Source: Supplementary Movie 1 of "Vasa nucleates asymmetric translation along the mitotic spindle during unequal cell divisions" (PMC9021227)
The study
The authors follow and manipulate Vasa, a DEAD-box RNA helicase implicated in translation, in live embryos of the sea urchin Strongylocentrotus purpuratus, to ask how it relates to protein synthesis and cell fate in early divisions.

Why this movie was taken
It is part of the basic description of Vasa, focusing on symmetric cell divisions during the 8-16 cell stage; another movie covers the asymmetric ones. Embryos were injected as zygotes with mRNA. Green is Vasa-GFP (tagged Vasa protein); magenta is mCherry-EMTB, a microtubule marker. Live confocal z-stacks were taken every 1 min, with embryos kept at 16 °C. The file opens with a title card, then shows 2D projections to follow the proteins over time, then 3D reconstructions to check imaging depth; the white lines in the last frame are probably the edges of the 3D box. Playback frames therefore do not all represent successive times. No clock or scale bar is visible in the frames supplied.

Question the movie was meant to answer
Where is Vasa-GFP in the cells relative to the microtubules, and does this change over time or differ between cells?

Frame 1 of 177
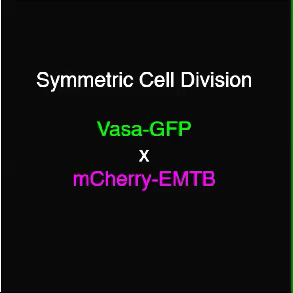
The system is an early sea urchin embryo, whose blastomeres cleave quickly with little growth, living on maternal mRNA and proteins but still needing new translation, for example of cyclins, to enter each mitosis. At the 8-cell stage, four animal and four vegetal blastomeres share one cytoplasmic inheritance but are about to divide differently. In normal development the animal cells split equally into mesomeres, while the vegetal cells split unequally into macromeres and small micromeres. This movie concerns the equal divisions.

In each cell, microtubules grow from centrosomes as interphase asters, reorganise into a bipolar spindle, and then position the cleavage furrow. mCherry-EMTB binds along them and so reports the cell-cycle stage. Vasa is an RNA helicase implicated in translation; earlier sea urchin work found it enriched in micromeres and associated with mitotic spindles. If Vasa-GFP gathers on the spindle here too, Vasa could be concentrating translation near the division machinery, and equal sharing between daughters would be expected. Because the GFP fusion is made from injected mRNA, its brightness partly reflects the injected dose, so its distribution is more informative than its total level.

No embryo is visible yet: this is the title card, so the cells' starting state and Vasa's position remain unknown.

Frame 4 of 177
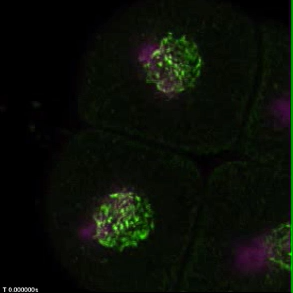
The blastomeres are probably in late interphase or prophase, with Vasa already concentrated around the nucleus before any bipolar spindle is visible. In each of the two fully visible cells, Vasa-GFP forms bright granules and short strands over a rounded, nucleus-sized region, while the rest of the cytoplasm stays faint. EMTB marks a compact focus at the edge of this region, probably a centrosome nucleating microtubules. A weaker EMTB patch elsewhere on the margin could be its separating partner, preparing the two spindle poles.

Vasa and EMTB overlap only partly, so Vasa is not simply coating the microtubules. It may be held on perinuclear membranes or in RNA-protein granules, perhaps with ribosomes and mRNAs, ready to enter the spindle region once the envelope breaks down. Because this is a projection, a nuclear-surface shell cannot be told from signal inside the nucleus. The similar pattern in neighbouring cells suggests they are nearly synchronous. This is time zero, so no change can be judged yet.

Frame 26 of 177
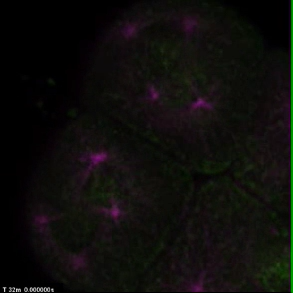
The blastomeres complete a mitosis, and Vasa passes through it before being lost. Up to 10 minutes Vasa strands thicken and line up between EMTB foci, placing Vasa in the forming spindle rather than at its poles, so my reading at time zero was slightly early. From 12 minutes the territory collapses: in the lower left cell its area falls about fourfold by 17 minutes, as in metaphase and after. In the cell above it lengthens, and by 19 minutes two Vasa masses lie along its long axis, as in anaphase. Both share the signal, one more dimly, perhaps because it is deeper. By 22 minutes both cells are faint.

A cell cut by the field edge behaves differently. Its Vasa parts by 15–17 minutes, with EMTB between the masses, probably midzone microtubules. At 32 minutes a granular patch where the outer mass lay is still two to three times brighter than Vasa over the other nuclei, while the sister side is nearly blank. Unequal division at the vegetal pole would fit.

Each whole cell now contains two pairs of EMTB foci, probably duplicated centrosomes of two daughter nuclei. Vasa probably detached or was degraded at mitotic exit; bleaching could contribute, so its return would be the test.

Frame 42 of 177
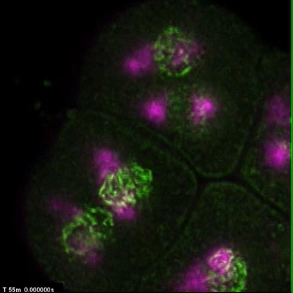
The daughter nuclei have entered the next mitosis, and Vasa has returned abruptly, so its earlier loss was mainly cell-cycle dependent rather than bleaching. From 32 to 50 minutes, the paired centrosomes stayed on opposite sides of each nucleus while their EMTB arrays changed from thin, spreading fibres to bright, compact caps. Vasa over these nuclei remained a faint mesh, and the patch retained at the field edge slowly faded.

The return starts at the nuclear rim. At 52–53 minutes Vasa draws a thin, nearly closed ring around each nucleus of the lower left pair, with a darker middle; by 55 minutes strands fill one of them, while the other is still ring-like. This order fits nuclear-envelope or perinuclear ER membrane folding inward as the envelope opens, although neither is labelled. EMTB spreads across the ring from one pole as it fills, consistent with microtubules entering the nuclear region, but many strands lie away from it.

Such a fast rise favours recruitment of existing Vasa-GFP over new synthesis alone, perhaps triggered by mitotic kinases. One nucleus still has faint Vasa although its neighbour is bright, probably because it lags by minutes.

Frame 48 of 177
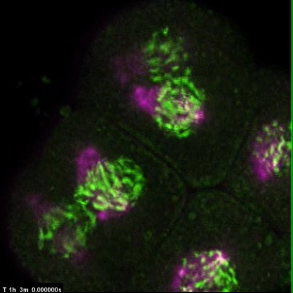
The lagging nucleus has caught up, supporting a delay of minutes rather than a lasting difference between sisters. Its faint Vasa became a mesh by 56 minutes and a strong network by 59, as EMTB spread inward from one pole. The neighbouring blastomere's nuclear region gained Vasa too, so a shared cell-cycle trigger with slight local delays probably drives recruitment.

After that fast start, Vasa changed more slowly: strands thickened into short rods across the nuclear regions. Many in the brightest region run roughly parallel, and some overlap EMTB, so entering microtubules may be organising them. Vasa still leaves much of the polar EMTB uncovered, again arguing against simple microtubule coating.

Besides ER, condensing chromosomes could explain these threads, since DNA is unlabelled. The collapse and parting of Vasa in the previous mitosis would fit either chromosomes or membrane carried with them, whereas the rim at the start of this round favours membrane. This second mitosis has not yet shown compaction or separation, so the cells are probably in prophase or prometaphase.

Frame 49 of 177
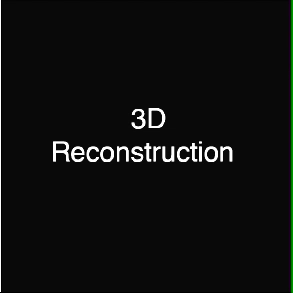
The cells show no new event here: a title card separates the projected time series from the 3D views, so the next images may revisit earlier times rather than continue the mitosis. The projection series ended at 1 h 3 min with Vasa still in strands across the nuclear regions and EMTB strongest at the poles. Vasa's release from this second spindle, and its sharing between these daughters, therefore remain unseen.

Depth matters for several open points. If Vasa fills the space between the poles, it is probably within the spindle; if it forms a hollow shell, nuclear-envelope or ER membrane becomes likelier. Depth could also show whether Vasa and EMTB truly meet or merely overlap in projection, and whether the paired nuclear regions lie in separate, stacked daughters. Weak Vasa in some regions might partly reflect their depth, so the inferred lag between neighbours needs that check too.

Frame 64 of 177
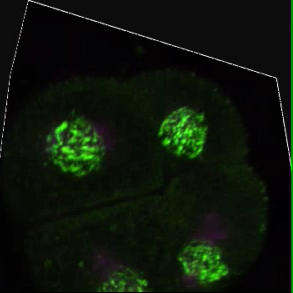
The reconstruction appears to replay the first mitosis from its start: four blastomeres round a common junction each hold a single Vasa territory of granules and short strands, with faint EMTB, as at time zero, not the paired nuclei seen at 63 minutes. The clear borders therefore separate parent blastomeres and say nothing yet about the division between their daughters. By the end of this interval the cells probably match about 5 minutes in the projection, in prophase or prometaphase.

Each territory stays broadly rounded as the view tilts, so Vasa occupies a globe or its shell rather than a metaphase plate. Strands cross the whole face of each territory without a consistently brighter rim, but that does not exclude a membrane shell.

EMTB sits as patches outside the Vasa territory, on opposite sides where both are visible, so much of the separation from the polar microtubules is genuine.

One lower blastomere goes from faint, grainy Vasa to a strong mesh while its upper neighbours' strands thicken into rods. Much of this happens while the view is nearly steady, so a lag of minutes in recruitment is likely here too. The cell catches up, so it shows no lasting difference. No anaphase is visible.

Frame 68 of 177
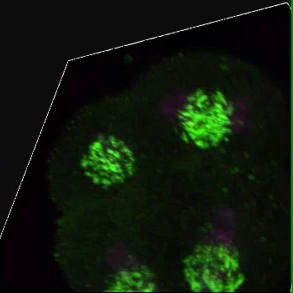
The four blastomeres still appear to be in prophase or prometaphase, with Vasa held between the spindle poles and no plate or anaphase. Most of the change comes from the turning view, though the strands also coarsen slightly while the view is nearly steady.

The turn brings two EMTB patches into view on opposite sides of one upper Vasa territory, supporting bipolar organisation in that cell. Many of its Vasa rods now run roughly from one patch toward the other, and the neighbouring cell's rods are also aligned. Spindle microtubules may therefore be combing a Vasa-bearing scaffold, though overlapping depths could exaggerate the alignment.

Two territories showed a straight side earlier in this interval that looks round now, probably where the imaged volume cuts them. One lower territory has a sparser centre, suggesting peripheral enrichment, whereas the upper ones look filled, so shell versus interior remains unsettled.

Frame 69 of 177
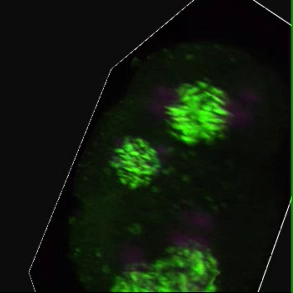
The blastomeres show no clear step forward in mitosis: Vasa still fills the zone between the poles, with no plate or separating masses. Most of the change comes from the turning view, which strengthens the bipolar reading. The larger upper Vasa territory remains flanked by EMTB on both sides, and its upper neighbour now shows faint EMTB at opposite margins, so both cells probably have a spindle forming around a Vasa-rich centre.

In these two cells, Vasa rods run more clearly from pole to pole, as expected if microtubules draw a Vasa-bearing scaffold, perhaps ER, along the spindle axis. However, blur along imaging depth could also stretch granules into parallel rods as the view turns, although the lower cells' Vasa still looks more like a curved mesh.

My hint of peripheral enrichment is weakened, because the sparse centre of that lower territory is not evident here. The two lower territories overlap in this view; they have not fused.

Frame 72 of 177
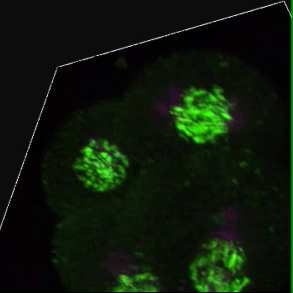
The blastomeres probably remain in prophase or prometaphase, as no Vasa territory has flattened into a plate or split. The change is almost all a turn of the view, which is useful for judging Vasa's arrangement. The two lower territories that overlapped now stand clearly apart, each with EMTB on its upper side, and notches in the embryo outline mark borders between neighbouring cells, confirming one Vasa territory per cell.

In the larger upper cell, the rods still run between the flanking EMTB patches, so pole-to-pole order there survives the turn. In its upper neighbour, the parallel rods now look like a granular mesh and the EMTB patches have dropped from view, so its alignment was probably exaggerated by viewing angle and depth blur.

The lower territory at right shows curved strands around a patchy, darker interior, so I dismissed peripheral enrichment too readily. A cage-like network, perhaps ER around the chromosomes, would fit, but neither is labelled.

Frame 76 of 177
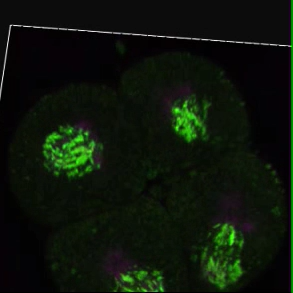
The blastomeres are moving from prometaphase toward metaphase and anaphase, out of step by minutes. The upper right cell's Vasa narrows and thins while the view barely turns, as expected if the scaffold is drawn together between the poles. The projection showed such a collapse from about 12 minutes, and this interval probably matches 9–11. Its rods have become an irregular mesh, and its second EMTB pole is out of view.

The lower right cell gives the clearest spindle-like arrangement. Its Vasa goes from rounded to elongated, with strands pointing toward the EMTB at its inner end, as expected if polar microtubules pull on a Vasa-bearing scaffold. Its middle is becoming sparser than its two ends, which may be the first sign that the mass is parting, though a gap in depth could look the same.

The upper left cell still has a full round territory, with Vasa rods running toward EMTB at its inner margin, so it probably trails its neighbours. The pole-to-pole order I said survived turning does not persist in every view. Clear borders now surround a small central gap, probably the early blastocoel.

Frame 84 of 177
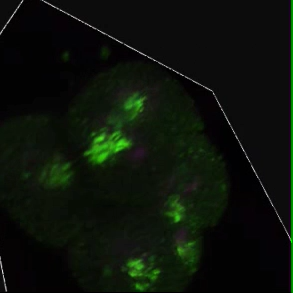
The blastomeres pass through metaphase and anaphase, and one divides unequally. While the view is nearly steady, Vasa in the lower right cell, which had a single mass, parts at its sparse middle. The cell surface then pinches in at that level and cuts off a small lobe containing the outer mass, while the inner mass stays in the large remainder. EMTB lies in the neck between the two, where midzone microtubules would be, so this is cytokinesis rather than two neighbouring spindles. A small daughter budding from a large one is what micromere formation looks like in another embryo of this species filmed for this study. Both daughters receive Vasa.

The upper right cell's Vasa shrinks to a narrow bar, as at a metaphase plate, with a loss of total signal that suggests release has started. The upper left cell follows minutes later: its round territory collapses to a band and then shows a bright and a dimmer mass, which draw apart as the view turns, with a dark line between them. This is probably its anaphase, with two similar-sized halves, but the turn makes the furrow uncertain.

The interval probably matches 11–16 minutes of the projection. Remaining rods share one slant after the turn, so depth blur may still shape them.

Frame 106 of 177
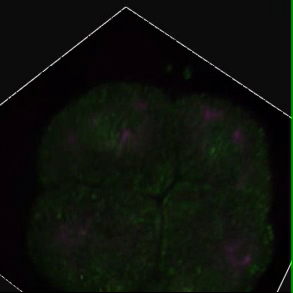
The blastomeres leave mitosis and Vasa disperses, falling from separated masses to a faint, grainy haze in all the large cells. This is real release rather than a deeper slice: Vasa masses are already divided when they fade, EMTB foci stay visible and sharpen at the same time, and the fall matches the loss at roughly 16–27 minutes in the projection. Vasa fades in each daughter mass rather than moving on to the poles, so detachment or degradation at mitotic exit fits best; the movie cannot separate the two.

The cell outlines change with it, from deeply notched lobes to broad cells pressed together along fine borders, as expected when blastomeres round up for cleavage and flatten again afterward, though the turning view contributes.

Near the small lower daughter, a bright patch in which Vasa overlaps EMTB outlasts the masses above it for part of the turn, so this cell may lose Vasa more slowly; it then lies at or beyond the field edge.

The upper right cell ends with two EMTB foci beside a weak Vasa mesh, as expected of a duplicated centrosome pair. As the embryo turned, the Vasa rods' slant changed with it, strengthening the suspicion that depth blur shaped much of the apparent pole-to-pole order.

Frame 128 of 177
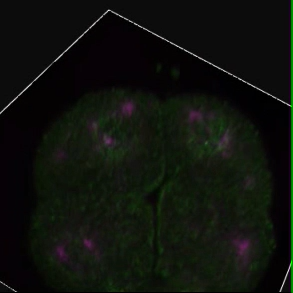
The blastomeres are between mitoses, rebuilding centrosome pairs around daughter nuclei while little Vasa is gathered there. In the lower left cell, one diffuse EMTB patch gives way to two compact foci, which flank a dark, rounded, probably nuclear area in some views. Duplicated centrosomes moving apart would produce this, although a small shift in depth could also reveal a second focus already there. EMTB sharpens in the other cells too while Vasa stays low, as in the projection from about 27 to 39 minutes, so the microtubule arrays grow without drawing Vasa with them.

In the upper right cell, Vasa forms a weak mesh between two EMTB foci, overlapping one slightly. It nearly vanishes partway through and then returns, so this is not yet convincing recruitment. The border between the upper and lower cells also fades, probably because the slice or tilt differs, not because cells fused. No new plate or anaphase is visible, as expected between divisions.

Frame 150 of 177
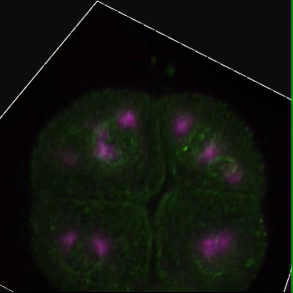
The blastomeres look poised between mitoses, with centrosomes set on opposite sides of nuclei where Vasa has only partly gathered. Partway through the turn, both upper cells show a round Vasa territory flanked by two compact EMTB foci, with a partial rim and strands across it. EMTB then appears as broader, brighter caps while Vasa stays weak, matching the sequence before Vasa's abrupt return in the projection: microtubule arrays probably strengthen first. A different slice could also enlarge the caps.

A small Vasa ring with a darker middle beside the upper right EMTB, and faint arcs beneath the lower pairs, favour a perinuclear shell, probably nuclear envelope or ER, at this stage. The ring may be a sister nucleus.

Turned edge-on, Vasa and EMTB both smear into parallel streaks, so I trust the earlier pole-to-pole rods even less. The lower left EMTB pair widens while the lower right narrows, so viewing angle is likelier than centrosome movement. No anaphase is visible.

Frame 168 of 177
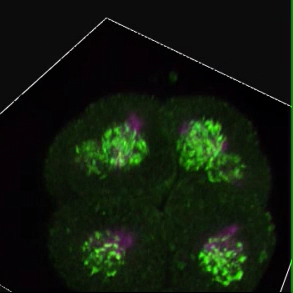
The blastomeres enter mitosis again, and Vasa is recruited nucleus by nucleus into the space their centrosomes had already bracketed. The upper right and lower right cells gain a Vasa mesh first, while the view barely turns. The main upper left and lower left territories stay faint, then fill later, partly during a larger tilt that makes their exact timing less certain. A smaller upper left territory gains Vasa before its larger neighbour, so the lag is local rather than one side of the embryo being dimmer. The projection shows the same abrupt return at 52–59 minutes, which here spreads the onsets over about 3–4 minutes and fits a shared mitotic trigger with small delays.

Growth then slows as strands thicken into short rods. Early meshes, clearest at lower right, look rim-like before strands cover the territory, consistent with perinuclear ER invading as the envelope opens, though neither is labelled. EMTB remains largely at the margins.

Each upper territory has a smaller partner, probably the sister nucleus from the previous division, and both members gain Vasa. No anaphase is visible.

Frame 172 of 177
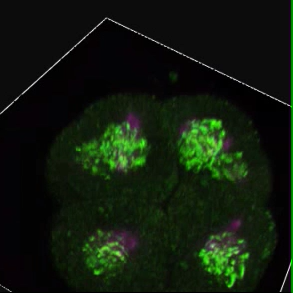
The blastomeres appear to be advancing through prometaphase: Vasa recruitment has nearly levelled off, and its network is now rearranging within each nuclear territory. The view holds still here, so these changes probably reflect time rather than tilt.

The smaller upper right territory is the most informative. Its Vasa was a rim around a darker middle and now forms a more filled patch, as expected if perinuclear ER moves inward while the envelope opens, although a small shift in depth could also fill it.

In the upper left cell, EMTB lies at both ends of the main Vasa territory and overlaps Vasa at the inner end, so microtubules have probably entered there from one pole. The lower right cell shows similar overlap on its pole-facing side, while Vasa strands lengthen on the far side, beyond visible EMTB. Vasa therefore still does not simply follow microtubules.

Neighbouring upper territories now touch in this view, but that does not show fusion. No plate or anaphase is visible.

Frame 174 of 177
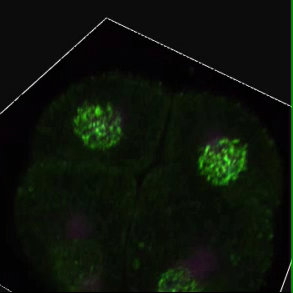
The cells did not go from dense prometaphase networks to these round territories by a mitotic step. After a still moment, every blastomere outline, Vasa mass and EMTB patch changes at once while the box stays fixed, so the reconstruction has jumped back to an early time. The second mitosis's anaphase and Vasa's second release therefore remain unseen; only the first round was followed to its end.

The two upper cells now each hold one compact Vasa globe of fine granules and short strands, much like time zero. Before the jump, each upper mass had a smaller neighbouring one. Those neighbours were probably sister nuclei made by the intervening division, although another depth could also hide them.

Vasa covers the face of each upper globe without a clear hollow, while EMTB is faint and largely at the edge. The lower left cell has only a Vasa haze near two EMTB patches, as at the start of the reconstruction, so it may lag in recruitment or lie deeper. The uneven start does not show a lasting difference between cells.

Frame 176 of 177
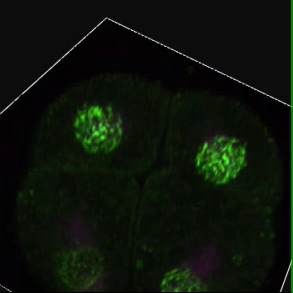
The lower left blastomere now appears to be recruiting Vasa, having started later than its neighbours. Its loose haze resolves in a single step into a round, nucleus-sized territory with a thin rim and a fine internal mesh, between an EMTB patch on its inner side and a weaker one at its far edge. Vasa therefore gathers around a nucleus whose centrosomes already seem to be in place, as in the later round. The rim again fits nuclear envelope or perinuclear ER, though neither is labelled. Of the two explanations I left open for this cell, a lag of minutes gains ground, but the cell borders also shift slightly, so a small change in depth could have helped.

The upper cells are further along: their globes stay the same size while granules merge into thicker strands, which suggests the network is reorganising after most Vasa has arrived. EMTB stays mostly outside Vasa, strengthening at the lower right pole. No plate or anaphase is visible.

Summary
Early blastomeres run fast mitotic cycles on maternal stores, and Vasa is gathered, carried into division and released in each. At 0 min Vasa-GFP already lay in granules and strands over each nuclear region, with EMTB at centrosomes on its margin. By 10 min strands had thickened between the poles; from 12 min the mass collapsed, as at metaphase, and by 15–19 min it parted into two, as at anaphase. Most cells were faint by 22 min. At 32 min each whole cell held two pairs of centrosomes, probably serving two daughter nuclei. EMTB built caps while Vasa stayed low; Vasa then returned at 52–59 min, first as a rim. At 63 min strands were still thickening, so the second release was not seen.

The 3D views replay this hour: total Vasa follows the projection closely. They show one cell dividing unequally, cutting off a small lobe, and then loop back to the start. Vasa may supply translation near the spindle, as its discoverers' later work proposes (PMC12925329), but translation was not measured here.

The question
Largely. Vasa lies between the microtubule poles rather than on them, with only partial EMTB overlap (frames 4, 42, 48, 72). It changes with the cell cycle: high at mitotic entry, split between two masses, low after exit, high again (frames 4–42; repeated in 64–168). In the cells that divide into similar halves, both masses carry Vasa and both daughter nuclei regain it, consistent with equal sharing, although one mass looked dimmer, perhaps from depth. Timing differs by minutes and laggards catch up (frames 48, 64, 168). One difference lasts longer: in the unequally dividing cell both daughters receive Vasa (frame 82), but a patch on the small daughter's side stays two to three times brighter than the other nuclear regions at 32 min, then fades by about 50. It is probably a micromere, but lies at the field edge. Pole-to-pole alignment of strands remains uncertain because it changed with viewing angle.

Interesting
First, Vasa begins each return as a thin rim with a darker middle and then fills in (52–55 min; frames 150–156). Vasa may associate with perinuclear ER or nuclear envelope that moves inward at envelope breakdown. Confidence is moderate; the rim-first order is clear in the projection, but the structure is unlabelled. Imaging Vasa with ER, lamin and DNA markers would test this.

Second, EMTB caps strengthen before Vasa returns, which then takes only minutes, and Vasa disperses again as the masses part. This suggests a mitotic switch that recruits and frees existing protein. Confidence in the order is high, in the mechanism low. Photoconverting cytoplasmic Vasa, blocking translation after Vasa-GFP has accumulated, or inhibiting Cdk1 or depolymerising microtubules just before entry would separate the causes.

Third, two kinds of cell difference appear. Neighbouring nuclei recruit Vasa minutes apart, probably from local differences in mitotic entry (moderate confidence). The small daughter seems instead to keep Vasa after exit, perhaps through slower release or less turnover (low to moderate confidence, one cropped cell). Imaging the whole vegetal pole with photoconverted Vasa and a Cdk1 activity sensor would distinguish inheritance, retention and timing.

